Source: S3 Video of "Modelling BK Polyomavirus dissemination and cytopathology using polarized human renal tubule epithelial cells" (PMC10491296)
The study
The authors grow primary human renal proximal tubule epithelial cells (RPTECs), infect them with BK polyomavirus (BKPyV, Dunlop strain), and examine virus entry, virus release and the effects of infection on the cells and the epithelial layer.

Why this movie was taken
To follow individual cells in an infected layer. Because of focus-distance limits, confluent RPTEC monolayers in fibronectin-coated chamberslides were used instead of permeable inserts. According to the methods, they were infected at MOI 1 and imaged live at 4 days post-infection; no marker shows which cells are infected. Left panel: oblique contrast. Right panel: fluorescence, with CellMask (orange) staining membranes and CellTox (green), a dye that cannot cross an intact plasma membrane, staining nuclei of permeabilized cells. Microscope: Zeiss CellDiscoverer 7, 20x objective with 2x tube lens, 37°C. One image every 10 min; the printed clock, read as h:min, runs from 00:00 to 02:20. Scale bar 10 µm.

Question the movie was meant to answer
How do individual cells and their neighbours in an infected monolayer behave over time, in membrane integrity, shape and position?

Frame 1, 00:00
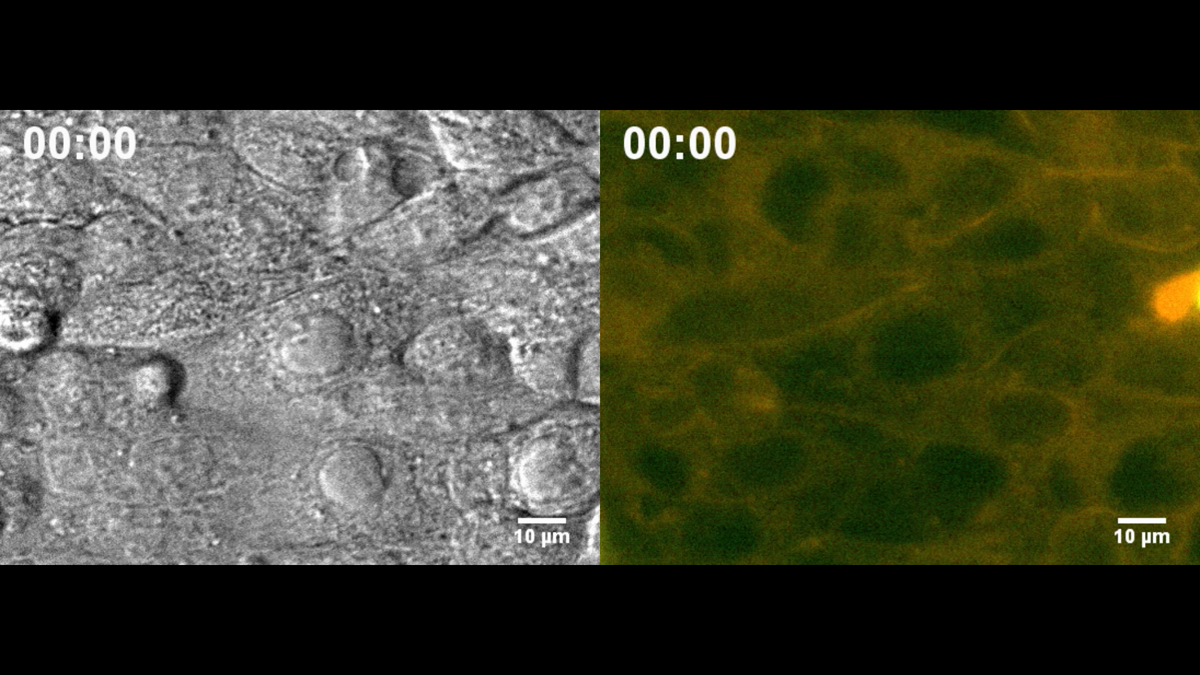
These are primary human proximal tubule cells, which in the kidney form a polarized, one-cell-thick barrier between tubular fluid and the tissue beneath. BK polyomavirus is a non-enveloped DNA virus that replicates in the nucleus. In these cells, strong T antigen expression follows an initial host S phase, and infection then drives repeated host DNA replication; very large T antigen-positive nuclei are reported in patient biopsies (PMC11620372). Progeny may escape when the cell lyses, and infected "decoy cells" shed into urine suggest that cells can also leave the epithelium. This movie tests how loss of membrane integrity relates in time to changes in cell shape and position, and how neighbours respond.

At four days post-infection the layer is still largely continuous, with flattened cells abutting along CellMask-stained borders, and its nuclei exclude CellTox. The exception is an intensely CellMask-stained body at the edge of view, whose rim is already CellTox-positive, so at least one cell or remnant was permeable before filming. Several cells have smooth, domed nuclei roughly 15 µm across; these may be virus-enlarged, but without an infection marker that is a guess.

The small bulge below the granular spindle-shaped cell is bordered by CellMask and belongs to a cell whose nucleus excludes the dye, so it is probably a living cell's raised end. Elsewhere, two round profiles about 7 and 9 µm across in a smooth cell may be vacuoles.

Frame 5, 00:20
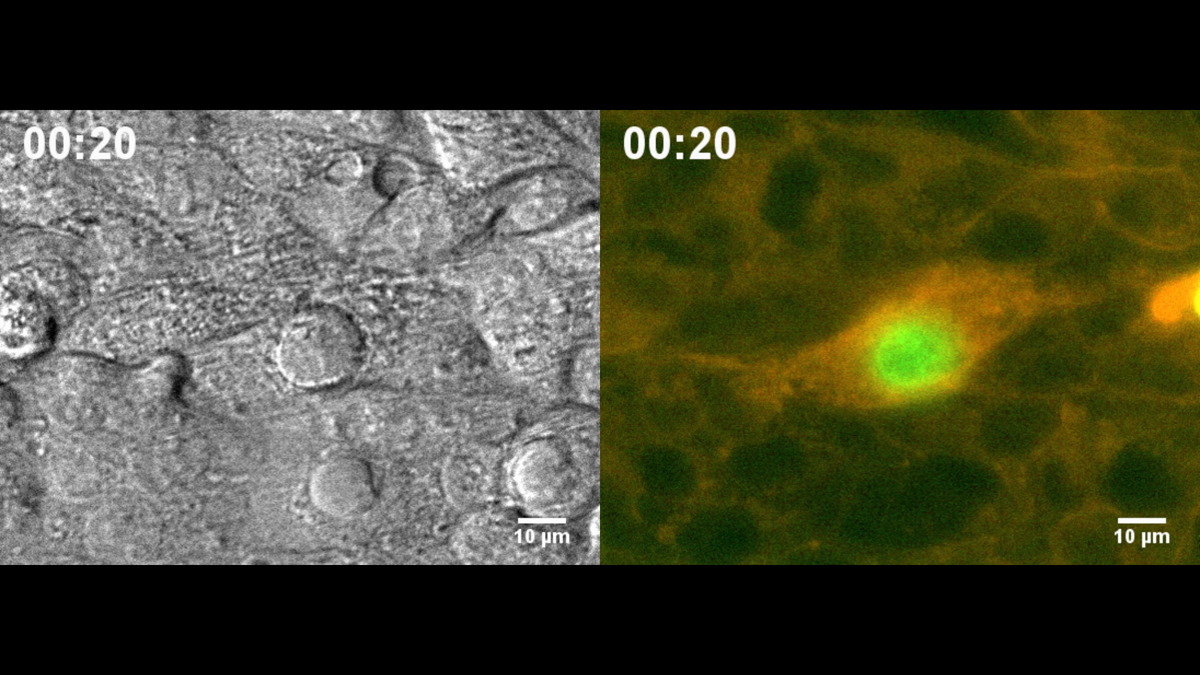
The central cell, one of those with a large, smooth nucleus, loses its plasma-membrane barrier while still in place in the layer. The first change comes at 00:10: its cytoplasm turns coarsely granular, its nuclear outline widens from about 16 to 20 µm, and CellMask brightens along its long borders, while the nucleus is only marginally lighter, perhaps the first trace of leakage. By 00:20 CellTox fills the nucleus and CellMask floods the cell body, probably because the dye now reaches internal membranes.

The granularity and widened nucleus probably reflect swelling as ion and water balance fails, followed by rupture. After the barrier opens the nucleus tightens slightly, to about 18 µm, with a sharper edge. It stays whole, and no blebbing or fragmentation is seen, which fits necrosis-like lysis better than classical apoptosis. Viral lysis is plausible, but infection of this cell is unmarked.

Adjoining cells still exclude CellTox, so the damage is confined to one cell, which has permeabilized before any obvious rounding or detachment.

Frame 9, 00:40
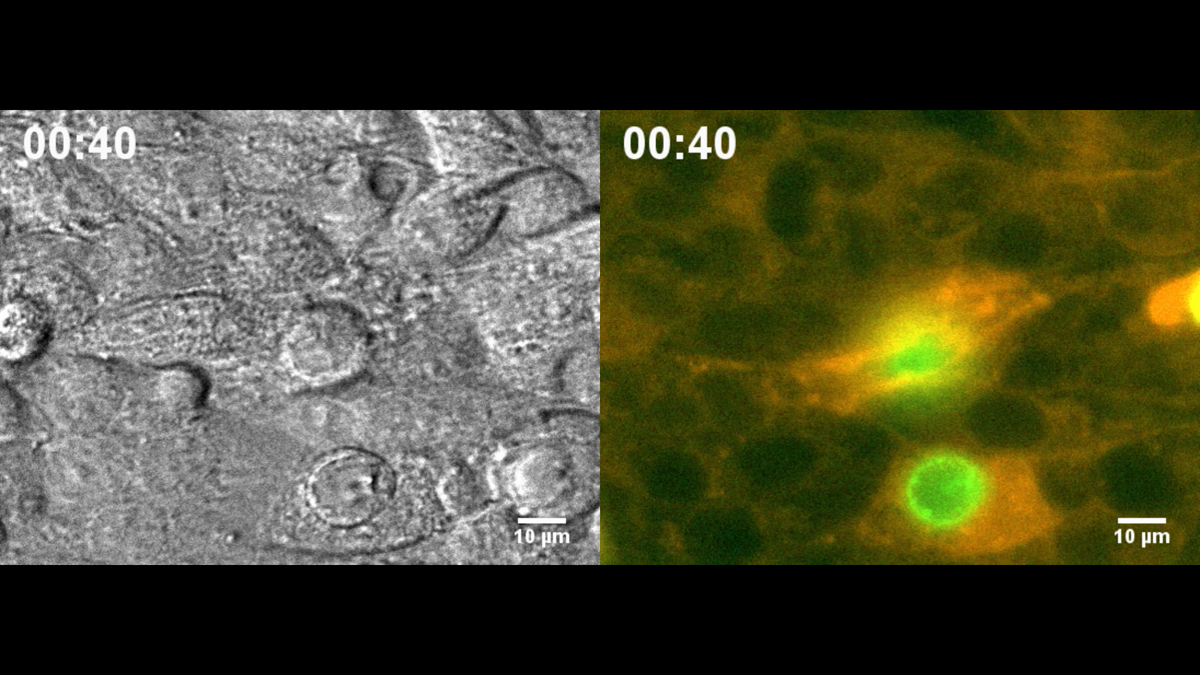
A second cell with a large, smooth nucleus now dies in place, repeating the central cell's sequence. At 00:30 its cytoplasm turns coarsely granular, its borders stand out, its nucleus looks wider and CellTox enters only faintly. By 00:40 the nucleus stains brightly and CellMask floods the cytoplasm, so the barrier goes from leaky to open in about 10 minutes. Early swelling as ion and water balance fails would fit, again favoring necrosis-like lysis.

CellTox is strongest around this nucleus's rim, suggesting DNA pushed to the periphery, perhaps by viral replication compartments, though dying chromatin can also marginate. The cell between the two still excludes dye, so damage is not simply spreading through contact; similar timing of infection is one possible explanation.

The first cell begins to collapse along its length: its tapering tail pulls back by about 7 µm, leaving CellMask-stained fragments. The smooth living cell that abutted this tail pushes its rounded end about 5 µm into the same region, the first sign of a neighbour taking up space. The first nucleus's CellTox becomes patchy and hazy, with a faint lobe beyond the cell's edge: DNA may be leaking, or the nucleus may be shifting out of focus.

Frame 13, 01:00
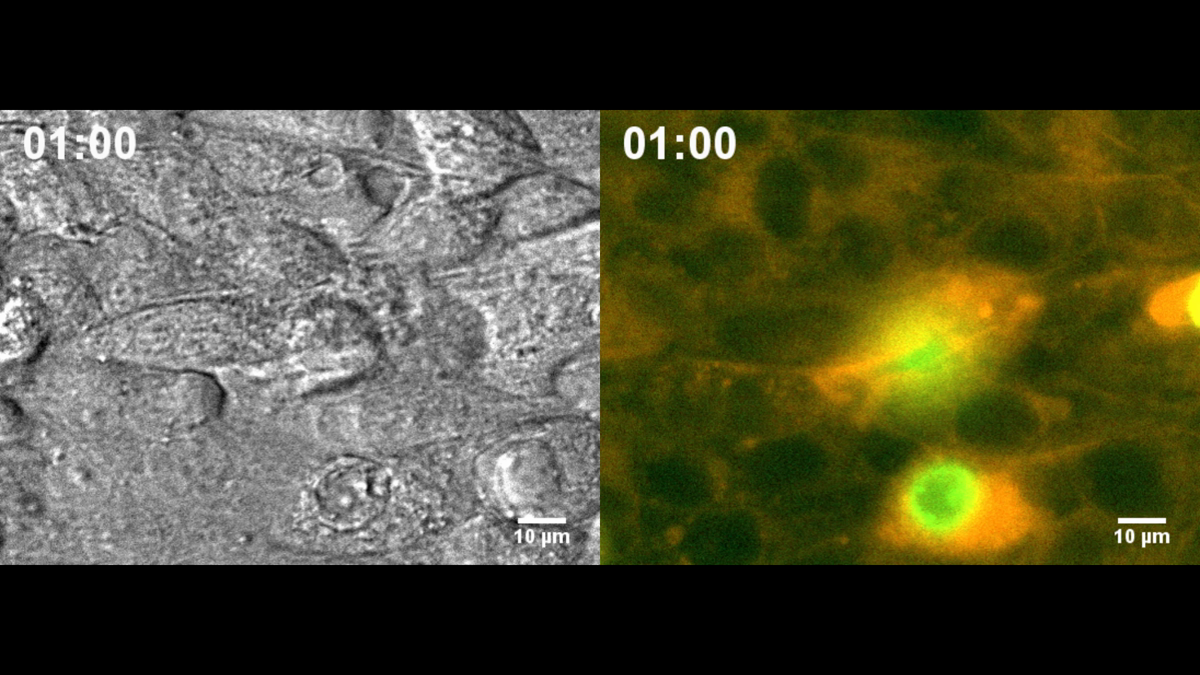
The layer continues to adjust around both corpses. The second cell brightens with CellMask as its body starts to pull in around the nucleus, which shrinks in width by roughly a tenth while keeping its bright CellTox rim. With its barrier open it can no longer hold volume, so passive loss of contents and weakening adhesion probably drive this; neighbours may also be squeezing it.

The first cell's tail withdraws a further few micrometres, and the smooth neighbour's rounded end keeps advancing into that region, probably as crawling that helps close the gap. In other epithelia neighbours extend lamellipodia under a dying cell (PMC7810754). The rest of the first corpse does not contract: its CellTox spreads into a broad, soft halo while thin CellMask strands across it stay fairly sharp. This may be a nucleus rising out of the focal plane, although leaking DNA remains possible. Detachment is not visible.

Neighbouring nuclei edge slightly toward the dead cells, and the adjacent spindle-shaped cell abuts the first corpse along a clearer border. No further cell admits CellTox, including the domed neighbour beside the second corpse, so death remains cell by cell.

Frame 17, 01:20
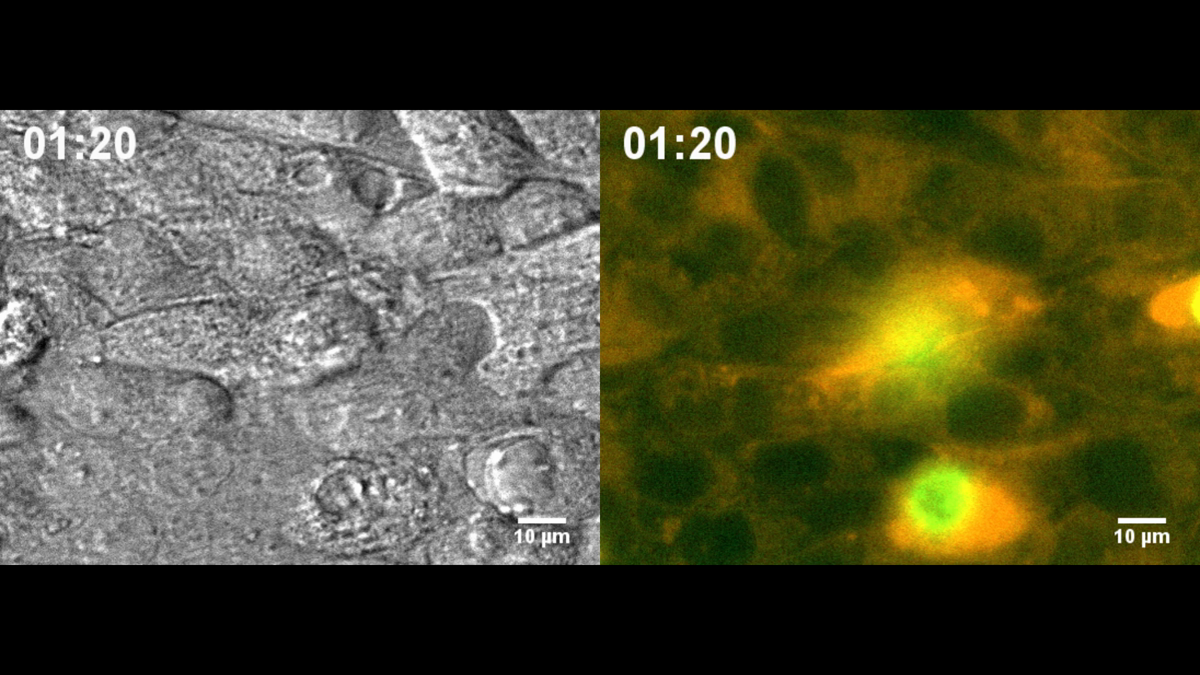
The smooth neighbour at the first corpse's tail nears the end of its advance, its rounded front now about 10 µm beyond its starting position. Other living cells are reshaping too. The CellTox core of the first nucleus fades into the surrounding haze, while a CellMask strand across it stays sharp and lengthens, and a dark oval, probably a living cell's nucleus, begins to show within the lower edge of the haze. Sharp living structures overlapping a blurred nucleus fit lifting, but DNA leakage is not excluded and the corpse has not left.

The dark shadow along the corpse's lower edge softens, while its bright margin remains. The smooth cell beyond its far end acquires a distinct rounded front, but this faces away from the corpse, so it shows an active living edge rather than movement into the gap.

In the second corpse the nucleus does not shrink further, yet its CellTox rim gives way to more even staining and its outline breaks up among coarse vesicles. Chromatin may be redistributing as the nucleus degrades, or the nucleus may be starting to rise out of focus. No new nucleus takes up CellTox, so neighbours are moving without losing their barriers.

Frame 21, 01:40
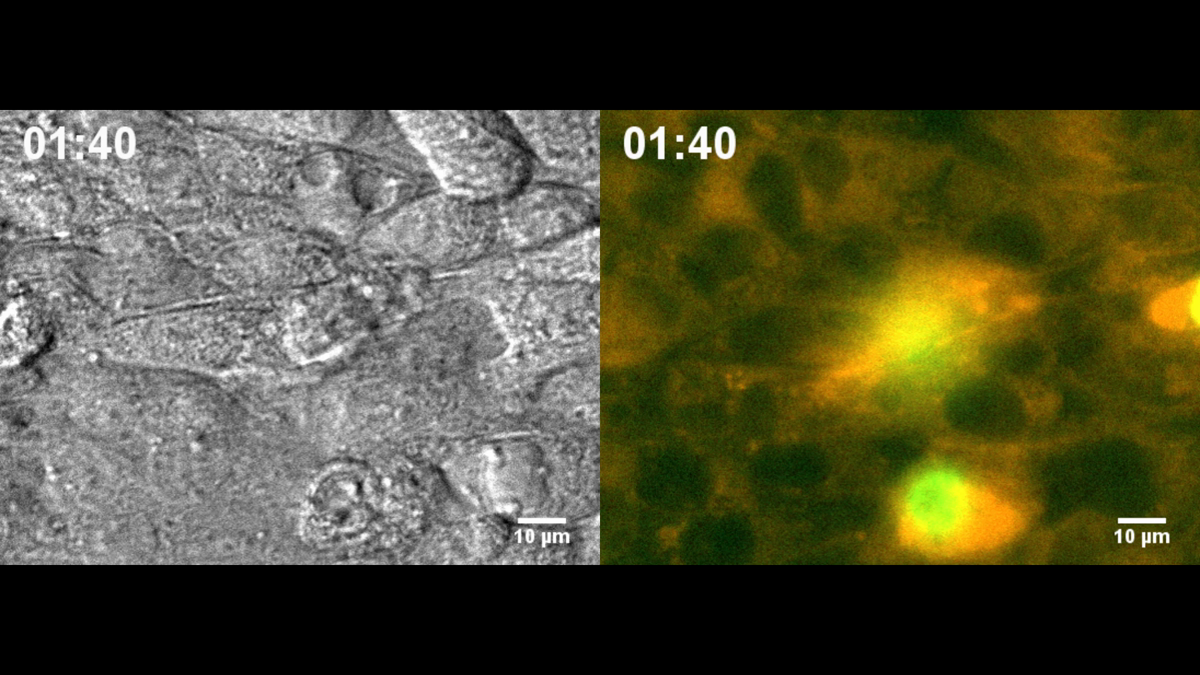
The first corpse gathers into a more compact granular mass in oblique contrast, gaining a bright, curved lower margin, although its CellMask-stained extent hardly changes. Its CellTox stays a soft haze crossed by sharper CellMask strands. This could be a collapsed cell losing adhesion and being squeezed up by its neighbours, but its sharp granular margin argues against the whole body having risen far, and it remains attached or trapped. The second corpse's body pulls in on the side facing the domed neighbour, yet its nucleus stays well defined, so my earlier suggestion that it was rising is not supported.

The domed neighbour spreads toward the second corpse. Its smooth, CellMask-poor area widens from about 18 to 24 µm, filling ground where a small cell profile had lain, while the nuclear dome inside it does not widen. This fits a living cell extending over or into space as the corpse contracts, rather than nuclear swelling before a leak; CellTox is still excluded.

Farther away, near the top of the layer, an elongated cell develops a thick, blunt, strongly shadowed end, probably by retracting or lifting its edge. It shows no CellTox staining, so this shape change occurs with the membrane apparently intact.

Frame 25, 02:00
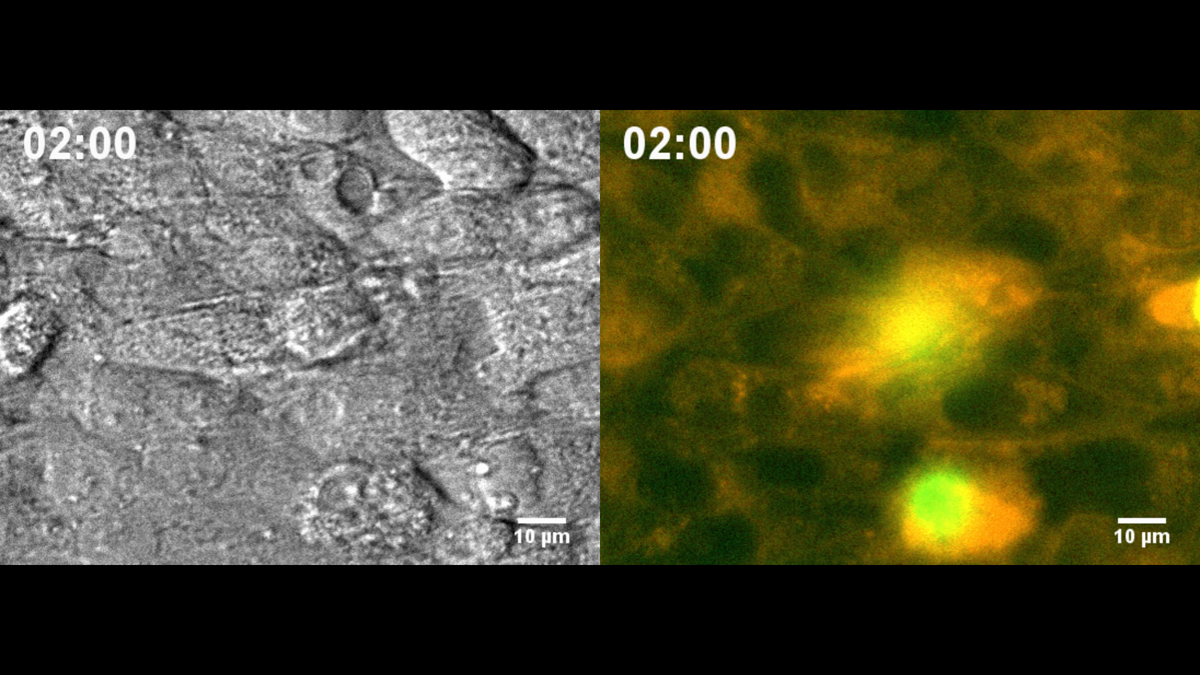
Both corpses stay lodged in the layer, so clearing a dead cell is proving much slower than the roughly 10 minutes its barrier took to fail. The first corpse remains a compact, granular mass, while several fine CellMask strands now cross its blurred CellTox halo. These may be neighbours' thin edges or folded membranes beneath a raised corpse. The second corpse's internal nuclear outline dissolves among coarse vesicles and its CellTox becomes more even, probably as chromatin structure and the nuclear boundary break down.

The domed neighbour stops spreading: its smooth area holds at about 24 µm and still excludes CellTox, so the cell has taken up new ground beside the second corpse without losing its barrier. Bright, refractile granules remain beside its nucleus; some may be corpse debris, though their origin is not shown. The blunt cell near the top also keeps both its shape and its barrier.

Near that blunt cell, one of the two round profiles present since the start shows a more complete outline but is still about 8 µm across, so it has not expanded. Vacuolated tubule cells occur in BK polyomavirus nephropathy (PMC9027570), but whether this is a vacuole, and whether this cell is infected, is unmarked.

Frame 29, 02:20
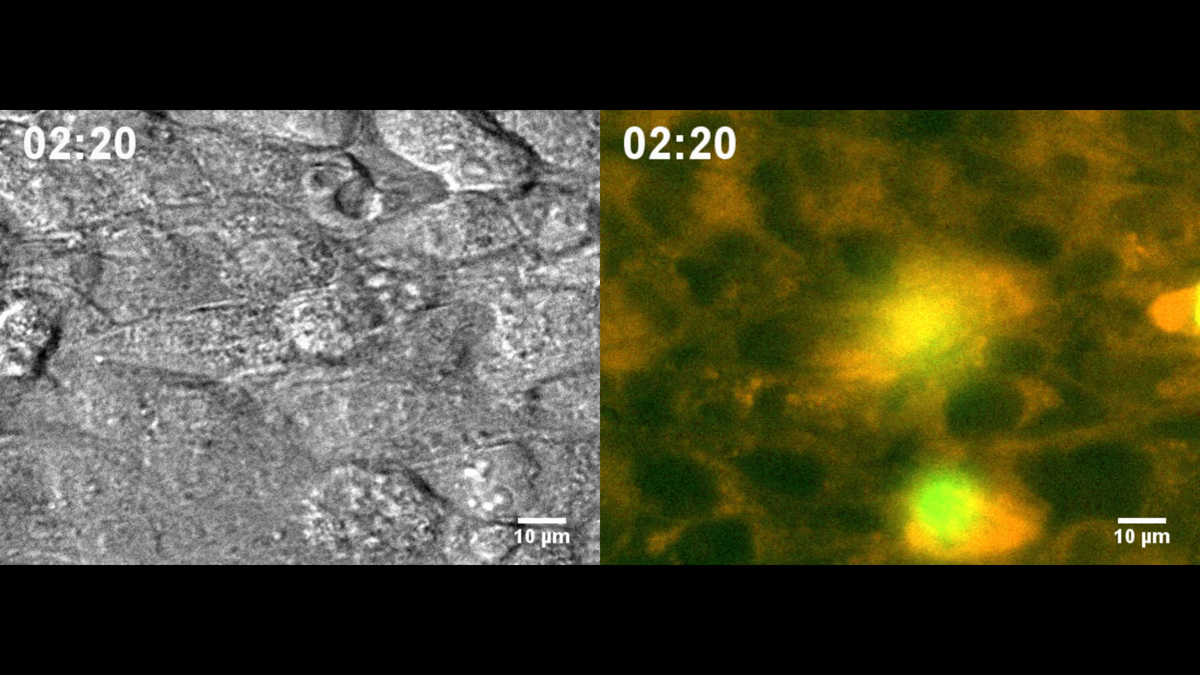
Neither corpse has left the layer by the end of the movie, about two hours after the first cell permeabilized, although living cells are still settling around them. The first corpse loses more of its fine CellMask strands and its trailing end blurs without clearly shortening, while dark, CellTox-free nuclei of neighbours stand out more clearly along its flanks. This is compatible with living cells closing in beside or beneath a partly raised corpse, but its granules remain distinct in oblique contrast. The second corpse's CellTox edge now softens too, so it may be starting to lift, though further chromatin breakdown could look similar.

Near the blunt cell, the smooth cell carrying the two long-standing round profiles draws in to a rounded outline about 15 µm across. The profiles themselves do not grow, so the change is in the cell's shape. They may be vacuoles or engulfed debris in a rounding cell; CellTox remains excluded.

The domed neighbour also survives with its barrier intact. In both deaths seen here, permeabilization came before collapse, and movement of neighbours into nearby space followed, but whether infection caused them remains unmarked.

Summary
The proximal tubule layer loses individual cells while their neighbours mostly keep their plasma membranes intact. At 00:00 the layer is largely continuous and its nuclei exclude CellTox, except for an already permeabilized body at the edge of view. The central cell turns granular and its nucleus widens at 00:10; it is permeable by 00:20. A second large-nucleus cell repeats this at 00:30–00:40, with an unstained cell between them. The first corpse pulls in its tail by about 10 µm between 00:20 and 01:00, then changes little in extent; the second contracts mainly from about 01:00 to 01:40. Living cells move as this happens. One smooth neighbour advances about 10 µm into the region of the first corpse's tail from 00:30 to 01:20, and the domed neighbour spreads toward the second corpse until about 01:40. The first nucleus blurs, which fits lifting or DNA leakage. The second loses its rim pattern from about 01:20. Neither corpse has left by 02:20. Non-enveloped virus could escape through such openings, but virus is not visible here.

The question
The movie answers this partly. The order is clear in both cells followed: granularity with a wider nucleus, permeabilization in place (00:20 and 00:40), then collapse. Neighbours change shape and position without taking up CellTox, starting within about 10 minutes of the first permeabilization. Lifting is an inference from blurring; the first corpse's granular body stays sharp in oblique contrast, and detachment is not seen. Infection is unmarked and this movie has no uninfected comparison, so neither death can be assigned to BKPyV. At population level the paper's companion movies help: on polarized layers, CellTox-positive objects rise from a few to more than 300 per field by 120 h in the infected culture and stay below about 20 in the mock culture. Two cells are too few to establish a general sequence.

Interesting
The second nucleus stains as a CellTox rim at 00:40, already fading by 01:20 and more even by 02:00. Viral replication compartments may have pushed host DNA outward, or dying chromatin may have marginated. The pattern is clear, the cause uncertain. Large T antigen staining, viral-DNA FISH and comparison with chemically lysed uninfected cells would separate these.

These corpses become permeable in place and linger for at least 100 minutes, whereas in a companion movie a cell peels away within one 10-minute interval, leaves a bare strip and lies gathered with a CellTox haze. Its nucleus excluded the dye in the preceding image, so whether it leaked before or after peeling is unresolved. There may be two routes of loss, in-place lysis and sloughing; the link to urinary decoy cells is a guess. Faster imaging with z-stacks and an infection reporter, plus CellTox on collected floating cells, would test it.

The domed neighbour carries a few coarse, bright granules from about 00:30 onward, yet excludes CellTox for the remaining 110 minutes. They differ from the fine granularity that filled both dying cells about 10 minutes before they leaked, so they do not by themselves predict death. They may be its own vesicles or debris from the corpse beside it. Confidence is low; longer imaging with labelled corpse membranes would tell.

